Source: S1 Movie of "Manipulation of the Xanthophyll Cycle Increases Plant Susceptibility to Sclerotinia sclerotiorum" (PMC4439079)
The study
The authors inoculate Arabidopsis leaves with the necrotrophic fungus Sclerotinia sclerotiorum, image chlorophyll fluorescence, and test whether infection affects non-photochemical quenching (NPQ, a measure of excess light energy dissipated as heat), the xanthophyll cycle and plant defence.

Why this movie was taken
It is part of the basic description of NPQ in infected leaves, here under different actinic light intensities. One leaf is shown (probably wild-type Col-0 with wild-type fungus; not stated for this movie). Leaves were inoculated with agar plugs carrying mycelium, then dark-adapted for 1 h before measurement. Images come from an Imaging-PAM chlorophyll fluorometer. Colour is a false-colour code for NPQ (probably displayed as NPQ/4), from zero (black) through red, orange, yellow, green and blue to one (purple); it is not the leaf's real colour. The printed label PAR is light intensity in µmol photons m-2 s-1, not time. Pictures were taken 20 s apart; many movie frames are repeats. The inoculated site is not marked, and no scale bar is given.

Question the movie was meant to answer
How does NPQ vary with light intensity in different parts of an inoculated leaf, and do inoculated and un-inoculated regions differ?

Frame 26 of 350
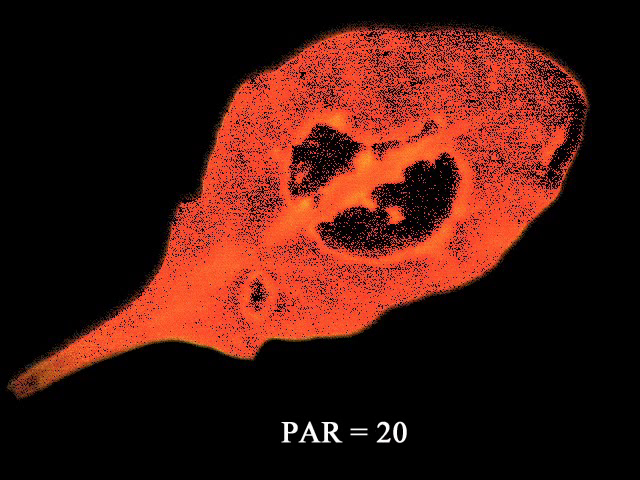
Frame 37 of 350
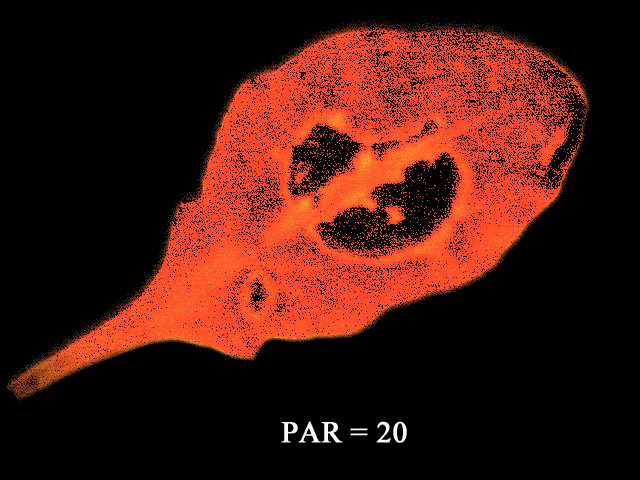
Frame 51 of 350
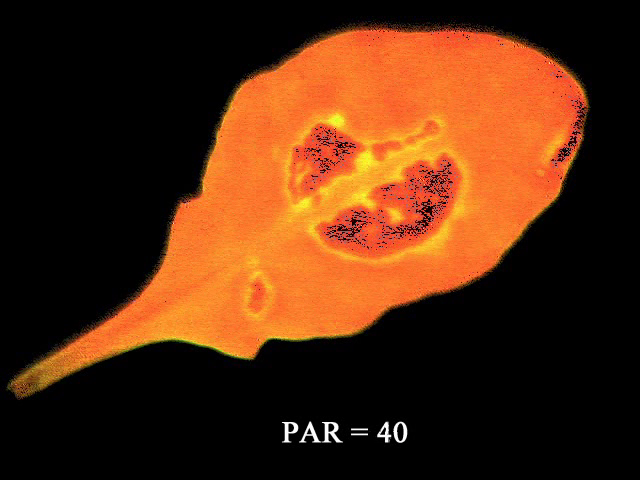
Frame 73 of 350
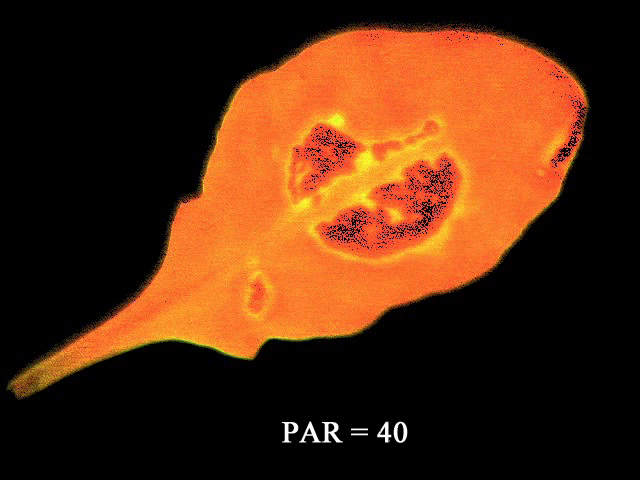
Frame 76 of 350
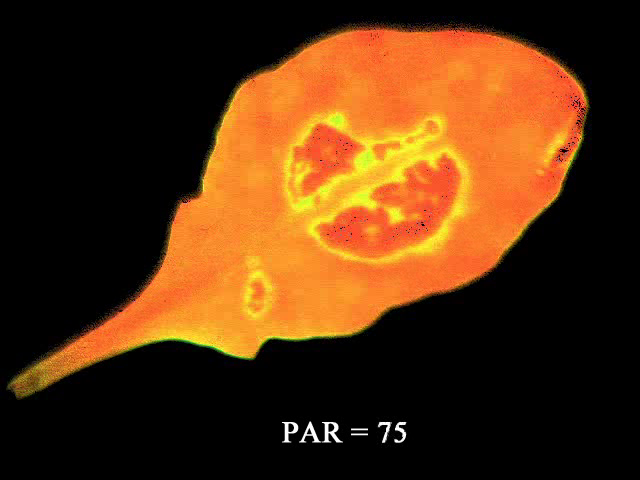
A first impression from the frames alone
Lesion-like interior skips the early quenching transient, then overshoots. Seen: the blade rises at PAR 40-75, falls at PAR 133 and 204, then rises again. The interior stays near zero at PAR 20, lifts only slightly at PAR 40, then climbs at every step and passes the distant blade by PAR 204-248. The difference is in the shape of the time course, not only its size. Established: after long darkness, inactive ATP synthase and Calvin cycle enzymes give a transient lumen acidification and NPQ. Inference: two defects may be stacked in the same cells, a weak first build-up of the gradient (slow electron transport or a leaky membrane) followed by failure to relax it (late ATP synthase or carbon fixation). A simple 'less' or 'more' NPQ label would miss this.

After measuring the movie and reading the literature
Lesion centre quenches slowly and keeps it
In three Arabidopsis leaves attacked by Sclerotinia, the centre of the lesion was slow to start dissipating light energy as heat, and in the two leaves that were then darkened it kept most or all of that quenching while healthy tissue lost much more of its own.

Limits first: one leaf per movie, no mock plug, no raw Fm', and no dark phase for the S1 leaf. Mechanism is inferred.

When a dark-rested leaf meets weak light, healthy tissue briefly switches on heat dissipation and then relaxes it, an effect attributed to ATP synthase that is still inactive (PMC5522872). In S1 the blade shows it: distal hue is 22.8 at PAR 75, 18.1 at PAR 204, then climbs. A dip occurs in over 99% of distal and proximal blade pixels and in none of 6,713 interior pixels, which are mostly black at PAR 20, rise at every step to PAR 370 and pass the distal blade between PAR 133 and 204. The observation is confirmed, with corrections: the bright rim, and most of the petiole, also lack the dip, and the interior never overtakes the rim.

S1 raises light and time together, so I used the constant-light movies; part of the lesion lags in both (3 of 3 leaves). In S3 (133), lesion pixels chosen only for being low at 40 s show no transient and climb to NPQ about 0.75 at 4 min. After light-off 90% are higher 30 s later, and the median ends at about 0.89, while fast lesion pixels and blade fall. In S2 (725) the interior does fall, but by 27% against 74% in the blade. So strong dark retention is seen in 2 of 2 darkened leaves, and a rise in 1 of 2.

This changes the interpretation. A weak first build-up of the proton gradient fits. Failure to relax that gradient fits poorly in S3, because quenching held by a gradient should fade in the dark. The better reading is lost rapid reversible quenching plus a slow, largely dark-stable loss of maximum fluorescence (about 0.6). The authors' DCMU, nigericin and npq4 curves have this shape but are two to three times smaller. In S4, without fungus, spots in the single pH 3.0 oxalate leaf lag and stay quenched; the pH 7.0 patch also lags at its ring but relaxes. That hints at acid injury and does not test it. A fluorometer effect in water-soaked tissue is not excluded.

The paper describes a ring that spreads over the infected area and low NPQ in necrotic centres, and its curves are for the leading edge. Their match to my fast tissue depends on the mask. The interior's kinetics are not plotted in the figures opened. The components are known; what is left as new is their arrangement inside the lesion, in few leaves. Raw Fm' and Y(NO) for interior and rim, long dark recovery and mock plugs would decide it.

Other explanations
1. First reader's two-defect gradient model in the same cells (weak first build-up, then failure to relax the gradient). For: no dip, monotonic rise, S1 alone cannot exclude it; S2 interior keeps a reversible part. Against: in S3 the interior does not relax in the dark. It survives if the gradient is held for over 2 min of darkness. 0.15.
2. Measurement effect: wrong Fm reference, unsaturated pulses, pulse-driven photoinhibition or optics in water-soaked tissue. For: interior starts at or below zero and rises when actinic light goes off in S3; Fv/Fm is low in lesion centres (Fig 1A). Against: smooth rise in 3 of 3 leaves, larger at higher light (59 hue at 240 s in 133 light, 86 in 725). Not excluded without raw Fm'. 0.2.
3. Movie artefact (codec, drift, repeated frames). Steps coincide with label changes and neighbouring regions change in the opposite direction in the same frames. 0.03.
4. Dead, unresponsive tissue. Against: the interior reaches about 1.4 NPQ units in S1. 0.02.

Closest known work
Nearest: PMC4439079 (source, opened). Same leaves; reports ring then whole area, fast rise and slow relaxation at the leading edge, low NPQ in necrotic cores. Left as new: the interior's own induction and dark kinetics, measured in 3 and 2 leaves.
PMC5522872 (passages read): transient NPQ after dark adaptation attributed to inactive ATP synthase, smaller in a constitutively active mutant. This already explains the healthy-blade dip. No infection.
PMC5727089 (passages read): defines slow NPQ components (qZ, qI) that persist without a pH gradient; healthy leaves, 10-60 min rather than 4 min.
PMC6381734 (passages read): spatial fluorescence parameters across Botrytis-infected ice plant leaves; no lesion-interior induction and dark kinetics found in the passages read.
PMC8000511 and PMC8707847 (search openings only, not opened): PSII imaging with Botrytis on tomato; infection-related NPQ change along induction in virus-infected tobacco.

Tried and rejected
Edge blur: the lag is present at all depths. Circular selection: the first S3 mask used late-dark signal; the main result held with a 40 s-only mask, but the close match of fast tissue to Fig 2F did not (0.91 and 0.43 instead of 1.18 and 0.70). Two small S2 'slow' patches (180 and 196 pixels) behave like blade and lose most of their quenching (129-138 to about 37); probably vein tissue. Within lesions, 40 s hue correlates only weakly with final dark hue in S2 (r -0.23; S3 -0.58). First S4 regions were misplaced and replaced; the spots are small and dim, a spike near 180 s is a shift or frame-mixing artefact, and most pH 3.0 infiltrated tissue is fast and does relax (137 to 58). The paper's claim that blade overtakes lesion above PAR 1175 cannot be tested: the movie ends at 1175 with the lesion still higher. No mock-plug movie. Literature search was limited to 7 searches of open-access titles and abstracts.

